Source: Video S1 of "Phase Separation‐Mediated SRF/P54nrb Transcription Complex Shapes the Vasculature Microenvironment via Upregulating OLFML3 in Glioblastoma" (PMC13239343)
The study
The authors study the transcription factor SRF in glioblastoma, its partner protein P54nrb (gene NONO), and how the two proteins are organised inside the nucleus, using cultured cells, purified proteins, mouse tumours and patient samples.

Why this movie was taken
It is part of the live-cell description of the two proteins. Human 293T cells (the text implies this line for this movie) were co-transfected with EGFP-SRF (green) and mCherry-P54nrb (red); yellow is where both signals overlap. It is a single merged fluorescence panel with no separate DNA or membrane marker. The paper describes both proteins as nuclear. No drug or bleaching is described for this recording. The printed clock runs from 0:00:00.000 to 0:03:21.884 (about 3 min 22 s). The file has 100 frames but only about 30 distinct images; the exact interval is not stated. No scale bar is visible.

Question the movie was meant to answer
How are the SRF and P54nrb signals distributed in a living cell, and how, if at all, does that distribution change over about three minutes?

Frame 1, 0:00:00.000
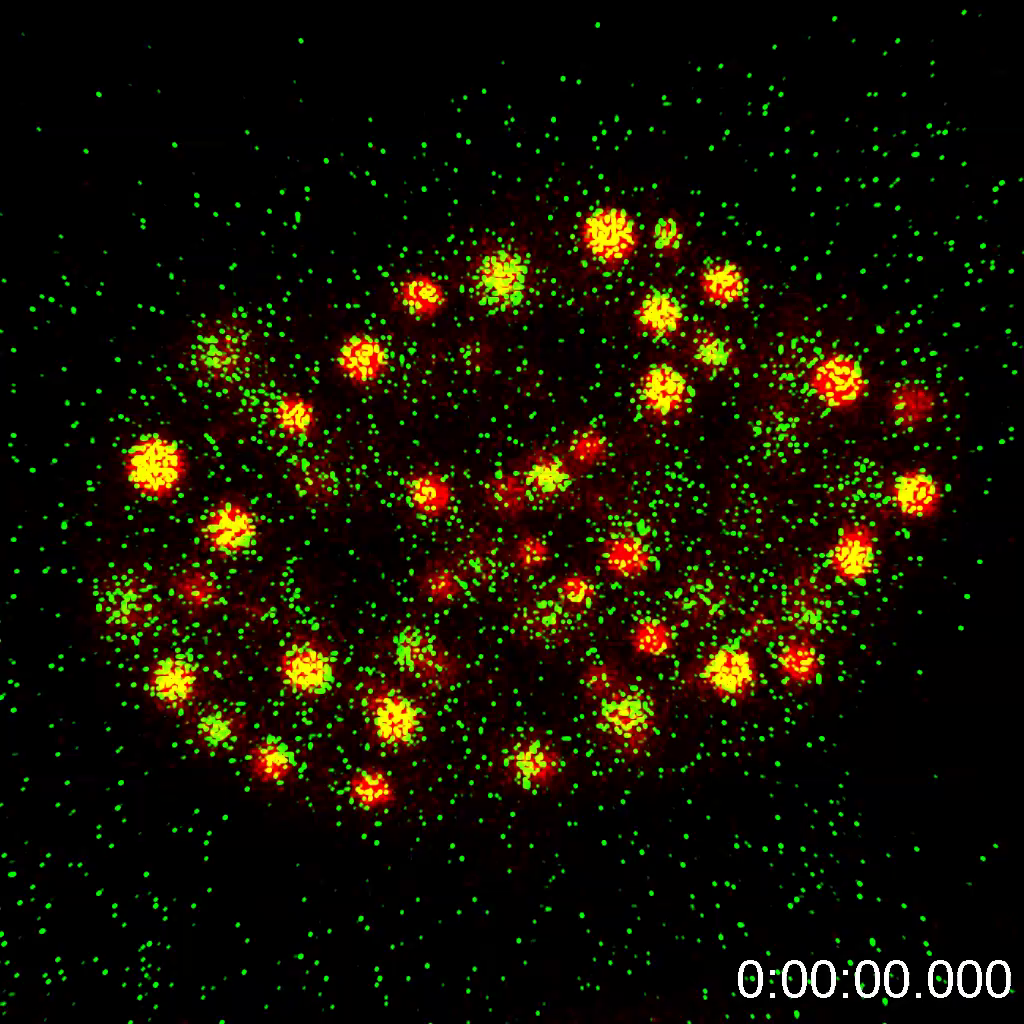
The movie shows one 293T cell making tagged SRF and P54nrb, and the oval territory holding the foci is almost certainly its nucleus, although no DNA marker confirms this. SRF is a transcription factor that binds CArG-box DNA as a dimer and, with partners such as MRTFs, drives growth and cytoskeletal genes. P54nrb binds RNA and DNA, dimerises with related proteins and, in other work, helps build paraspeckles on the RNA NEAT1. Multivalent contacts like these can gather proteins into membraneless condensates, and the recording asks whether SRF and P54nrb share such bodies and how those bodies behave over three minutes.

Both proteins are already concentrated in several dozen discrete, mostly round bodies, with P54nrb sparse between them. Many bodies contain both proteins, but the balance varies: some small central ones are mainly P54nrb, while a few diffuse ones are mainly SRF, perhaps through real differences in composition or because they lie at different depths. The sparse SRF specks around the nucleus are about four times denser than far from it, so some SRF is probably spread thinly through the cytoplasm rather than all being detection noise. With so few specks, graininess within bodies is not reliable substructure. Roundness suits liquid-like condensates but does not prove fluidity, and overexpression may enlarge or create them.

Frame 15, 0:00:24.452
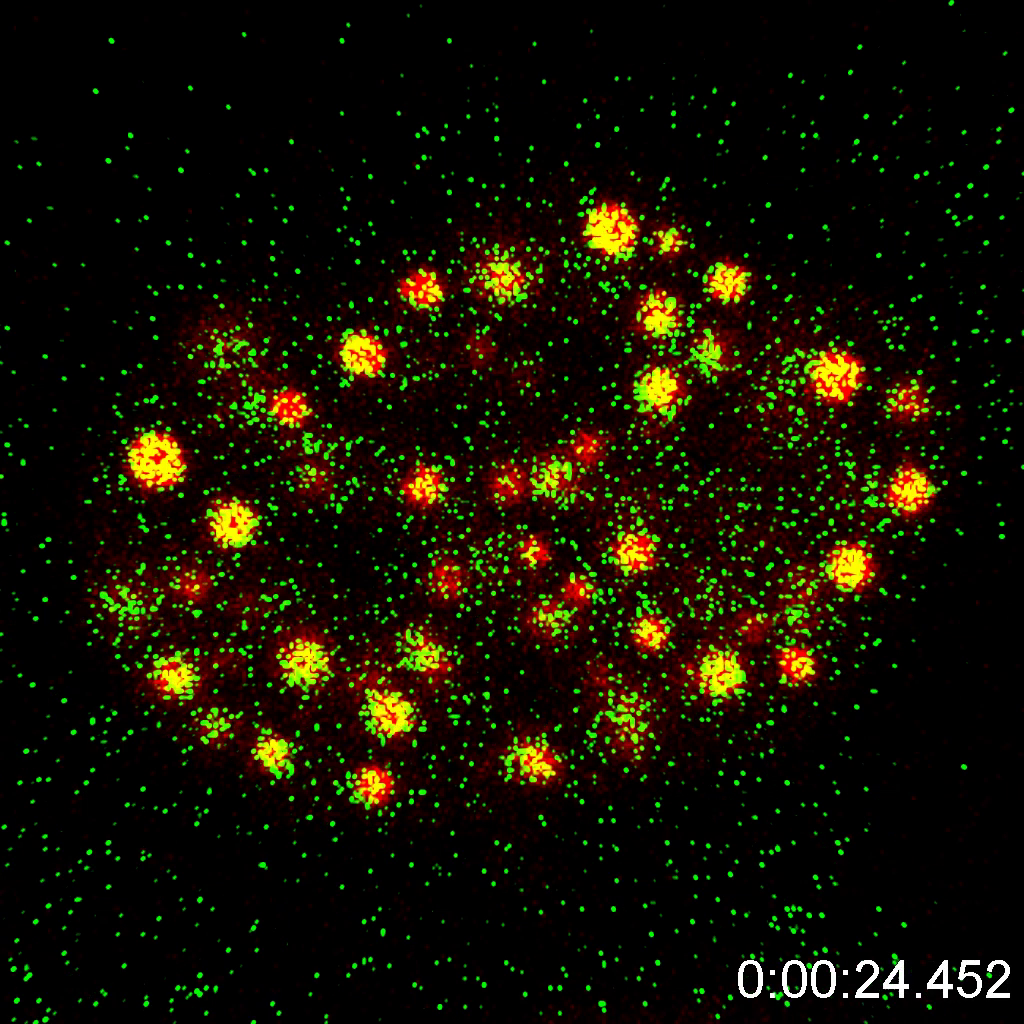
The shared SRF-P54nrb bodies hold their places over these 24 seconds: nearly all can be matched one to one, and I see no clear fusion, splitting or dissolution. Even close neighbours, such as the pair in the upper nucleus and the small central cluster, stay separate. Most bodies shift by less than their own diameter, and not all in the same direction, so slight nuclear drift cannot explain everything. They probably jostle within a crowded chromatin network that limits encounters, as reported for other nuclear condensates. Stable positions do not make them solid, because molecules could exchange quickly without changing a body's outline.

SRF overlap with P54nrb rises in some bodies, including one at the nuclear margin that was mainly P54nrb, and falls in others. With so few SRF-channel specks per body, this may be noise or movement through focus rather than recruitment, so the starting differences in balance should not be read as fixed composition.

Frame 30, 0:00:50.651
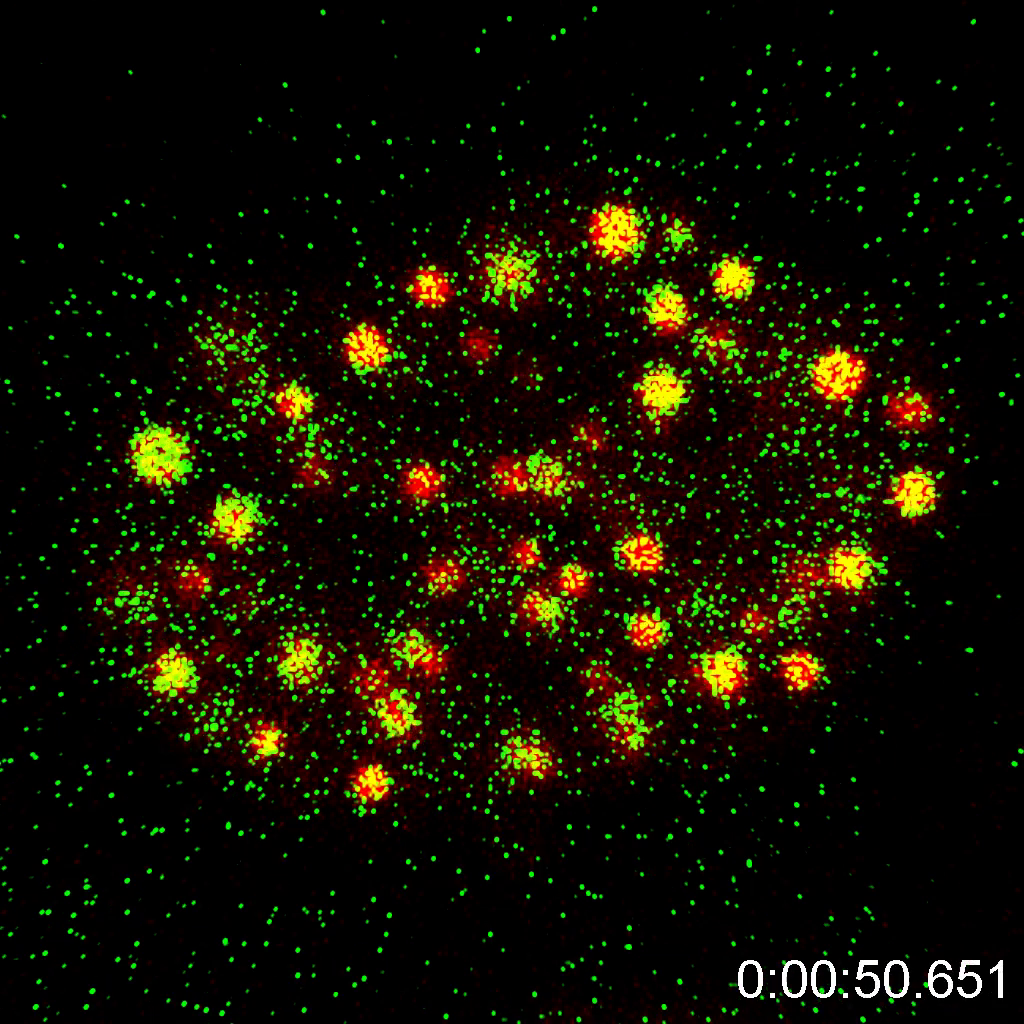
One large shared body near the left nuclear margin abruptly loses its P54nrb signal at about 33 seconds on the clock, falling within one imaging step to about 13% of its earlier level, while SRF stays at its earlier level in the same place. Focus drift or dissolution would not spare SRF this way. This is almost certainly deliberate bleaching of mCherry: a companion movie from the same paper shows this same body in P54nrb alone, centred on it from before the loss, as in a photobleaching test. Its closest neighbour also loses about a quarter of its P54nrb signal and keeps its SRF, as expected if the light spread.

P54nrb in this body is therefore mobile: dark molecules leave and fluorescent ones enter from outside, bringing its displayed signal halfway back in about 12 seconds and restoring clear overlap with SRF by 50.7 seconds, though not yet the original level. The displayed signal was saturated before the loss, so true recovery is probably slower. Bodies can hold position while their molecules exchange, although some return could come from fluorophores reversibly switched dark, a known artefact of such tests (PMC4169462). SRF's own exchange is not tested here. Elsewhere the bodies mostly jostle in place, with no clear fusion.

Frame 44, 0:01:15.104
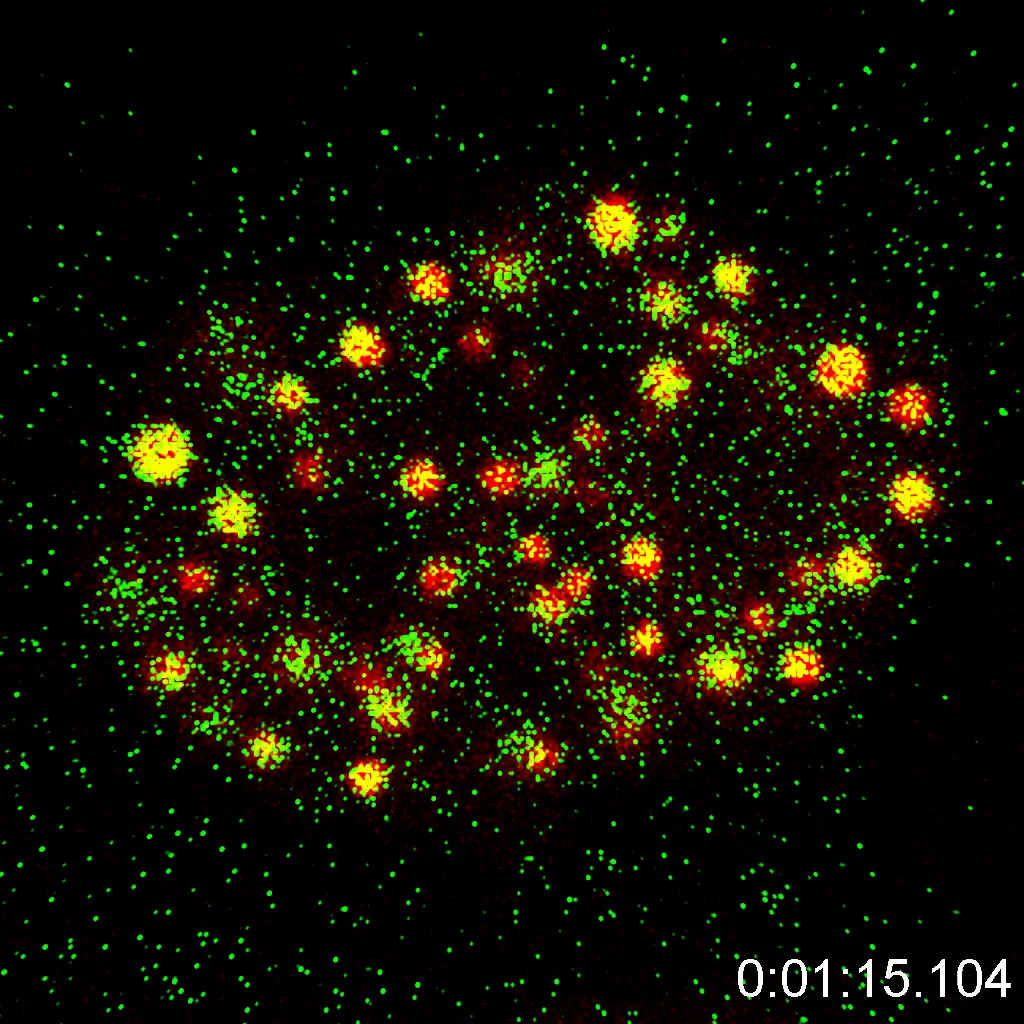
P54nrb keeps returning to the large shared body near the left nuclear margin, reaching about 88% of its displayed pre-bleach signal at 63 seconds and about 93% at 75 seconds, so that it again overlaps with SRF across the whole body. Much of its P54nrb therefore probably exchanges within tens of seconds. The body's core regains signal in step with its rim, so within the six-second sampling no front is seen moving inward: P54nrb mixes quickly inside the body, or its entry from the nucleoplasm sets the pace. SRF remains throughout and the body barely moves, so fusion with a neighbour did not supply the P54nrb. The brightest areas were saturated before bleaching and are less so now, so true recovery is lower than displayed and the immobile fraction cannot be estimated; reversible mCherry darkening also remains possible.

Elsewhere, bodies still move only locally. Two small central bodies approach until their edges touch, yet two centres remain, while the other central pair looks better separated; contact may be only apparent if they lie at different depths. Several bodies, including some in the lower left, lose P54nrb brightness while others gain it, which probably reflects movement through focus rather than coordinated exchange.

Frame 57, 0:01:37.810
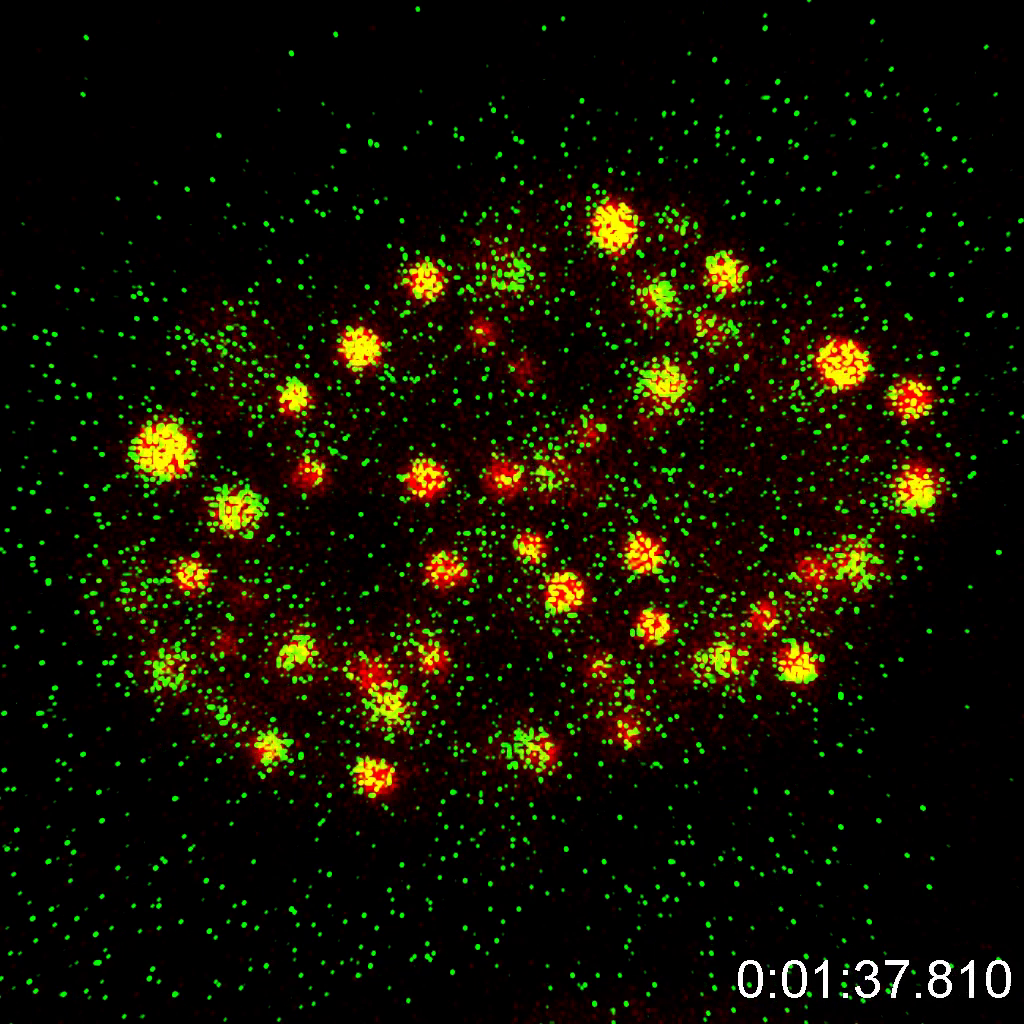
Two small shared SRF-P54nrb bodies near the nuclear centre appear to fuse, the first convincing coalescence in this movie. They were already touching at 75 seconds, become a single lopsided, elongated body by about 87 seconds, and are one nearly round body by 94 seconds that persists at 98 seconds. This makes the earlier contact likely to have been real. Slow approach followed by rounding within seconds is what liquid-like droplets do: surface tension pulls the joined body toward a sphere, while the surrounding chromatin probably limits how often bodies meet. The product contains both proteins and looks slightly larger than either parent, as pooled material should, although one body slipping behind the other in depth is not excluded.

The large body near the left margin retains its recovered P54nrb signal. Other neighbours stay separate, and the uneven P54nrb dimming near the lower right and lower left margins probably reflects focus changes.

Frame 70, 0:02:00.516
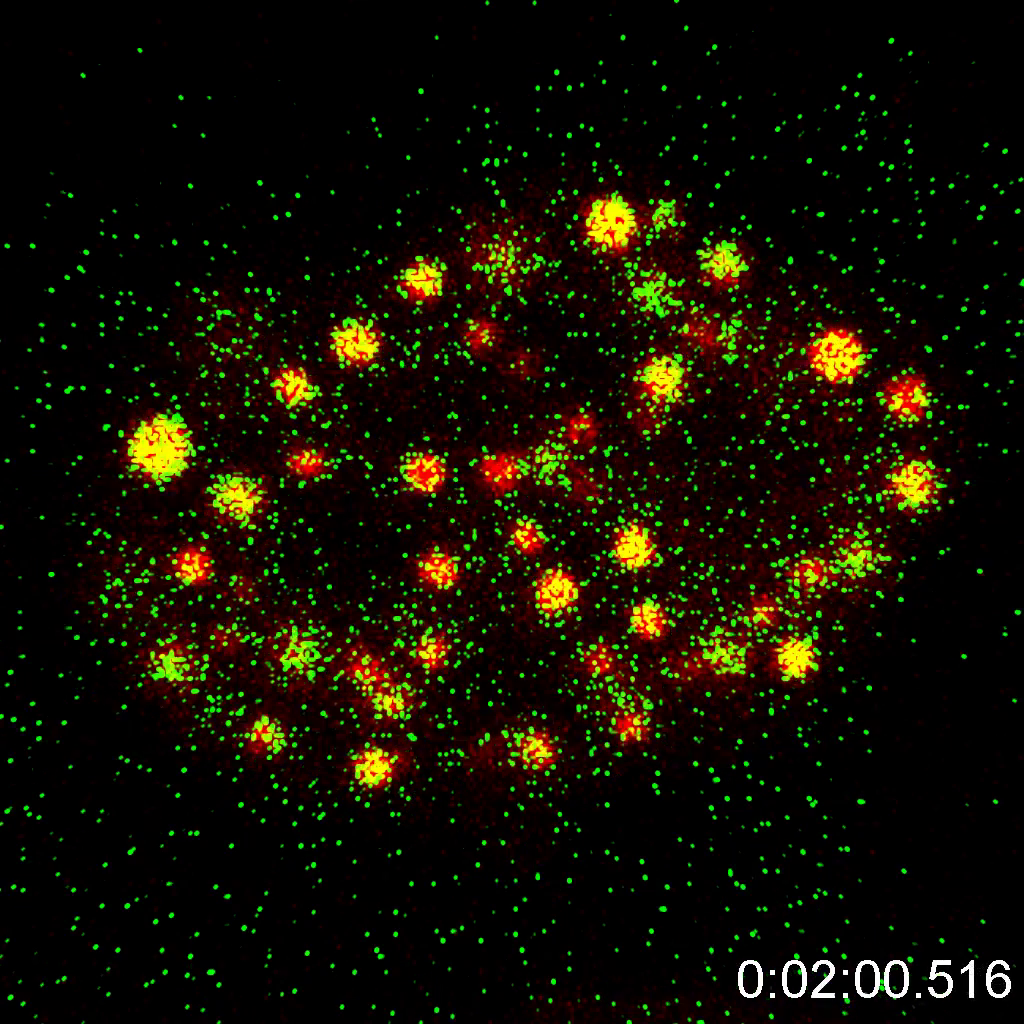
The body formed by the apparent central fusion stays single and roughly round through these 23 seconds, with SRF and P54nrb still together. That makes true coalescence more likely than a brief overlap in depth: two bodies passing at different depths would have had a chance to separate again. I see no further clear fusion, splitting or dissolution, and even the closely spaced lower-left pair keeps two centres. Fusion is therefore possible but rare here, probably because chromatin restricts encounters.

Many bodies shift slightly in the same direction, suggesting small nuclear or stage drift, with uneven local jostling on top. The large left-margin body keeps its strong SRF-P54nrb overlap, so its regained P54nrb is stable, though saturation could hide further recovery. An upper body becomes diffuse and mainly SRF, and another in the lower left loses P54nrb too. Their blurring suggests movement out of focus, so this is weak evidence for selective P54nrb release.

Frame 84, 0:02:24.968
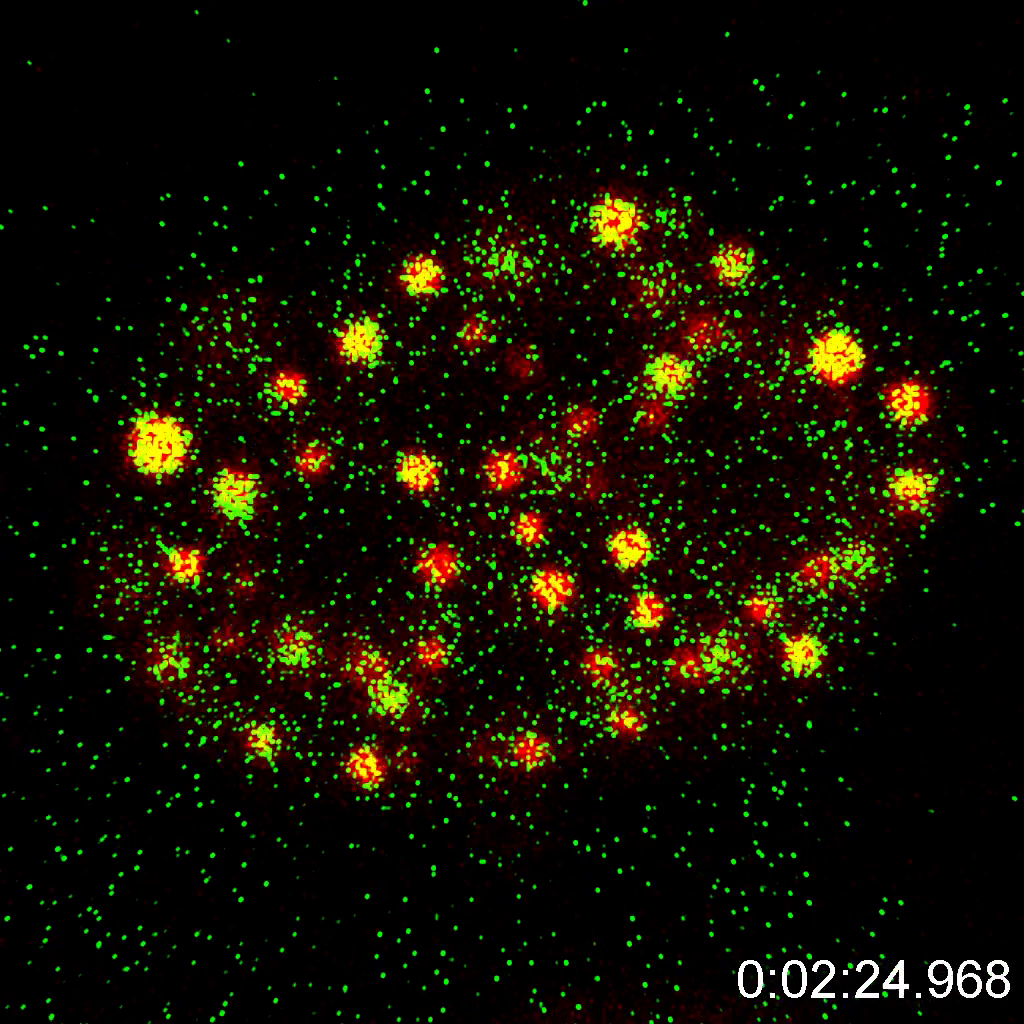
The SRF-P54nrb bodies remain dispersed through these 24 seconds, with no clear new fusion and most moving less than their own diameter. The central fusion product stays single and roughly round, and the large left-margin body keeps its strong overlap, so both earlier changes have lasted.

Contact does not always lead to merging. In the upper right nucleus, a fainter, mainly P54nrb body looks like a tail on a larger shared body, most closely joined around 129 to 141 seconds, but by 145 seconds two centres are distinct again. They were probably only touching, or overlapping at different depths; splitting of one body is less likely because the tail was already visible at 120 seconds. Chromatin between bodies or differences in composition could prevent merging, but neither is tested here.

The diffuse, mainly SRF body above them fades, leaving faint P54nrb signal. Its blurred outline favours movement through focus over selective SRF loss.

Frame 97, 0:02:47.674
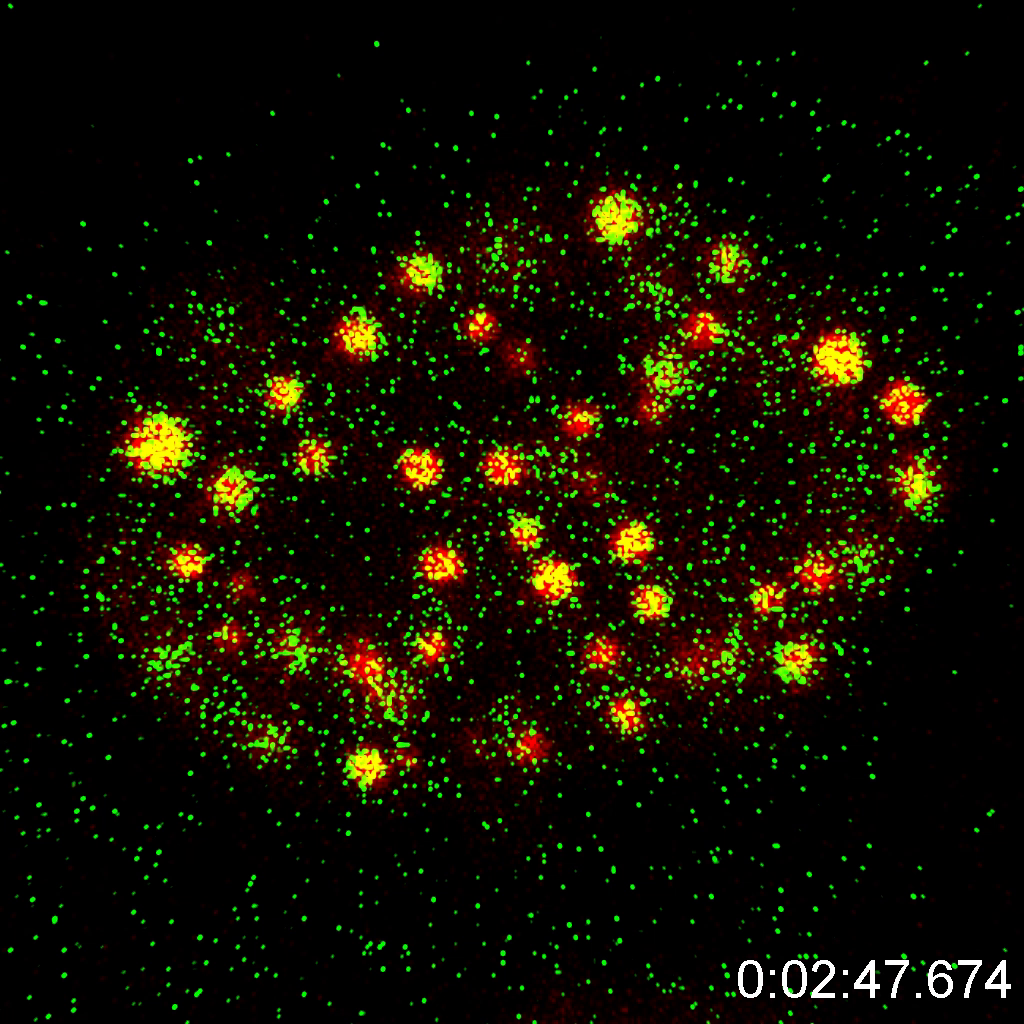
The SRF-P54nrb bodies keep their arrangement for another 23 seconds, and what changes is mostly which of them lie in the focal plane. In the upper right nucleus, the larger body of the earlier touching pair starts to blur by about 152 seconds and loses much of its P54nrb signal, while a small body just above it becomes sharper. In the lower left, a mainly SRF body spreads out and fades as its P54nrb-rich neighbour brightens. Across the nucleus, bodies near the margin tend to lose P54nrb signal relative to interior ones, with no gradient from one side to the other. That fits the focal plane slipping away from the widest section of a rounded nucleus better than tilt, dissolution or transfer of protein, although local exchange cannot be excluded in one optical plane.

The touching pair still has two centres despite repeated close contact, which again suggests that contact alone is not enough for fusion, or that the two lie at different depths. The central fusion product and its small neighbour draw closer but also remain separate. The large left-margin body keeps its strong overlap, with no second abrupt P54nrb loss.

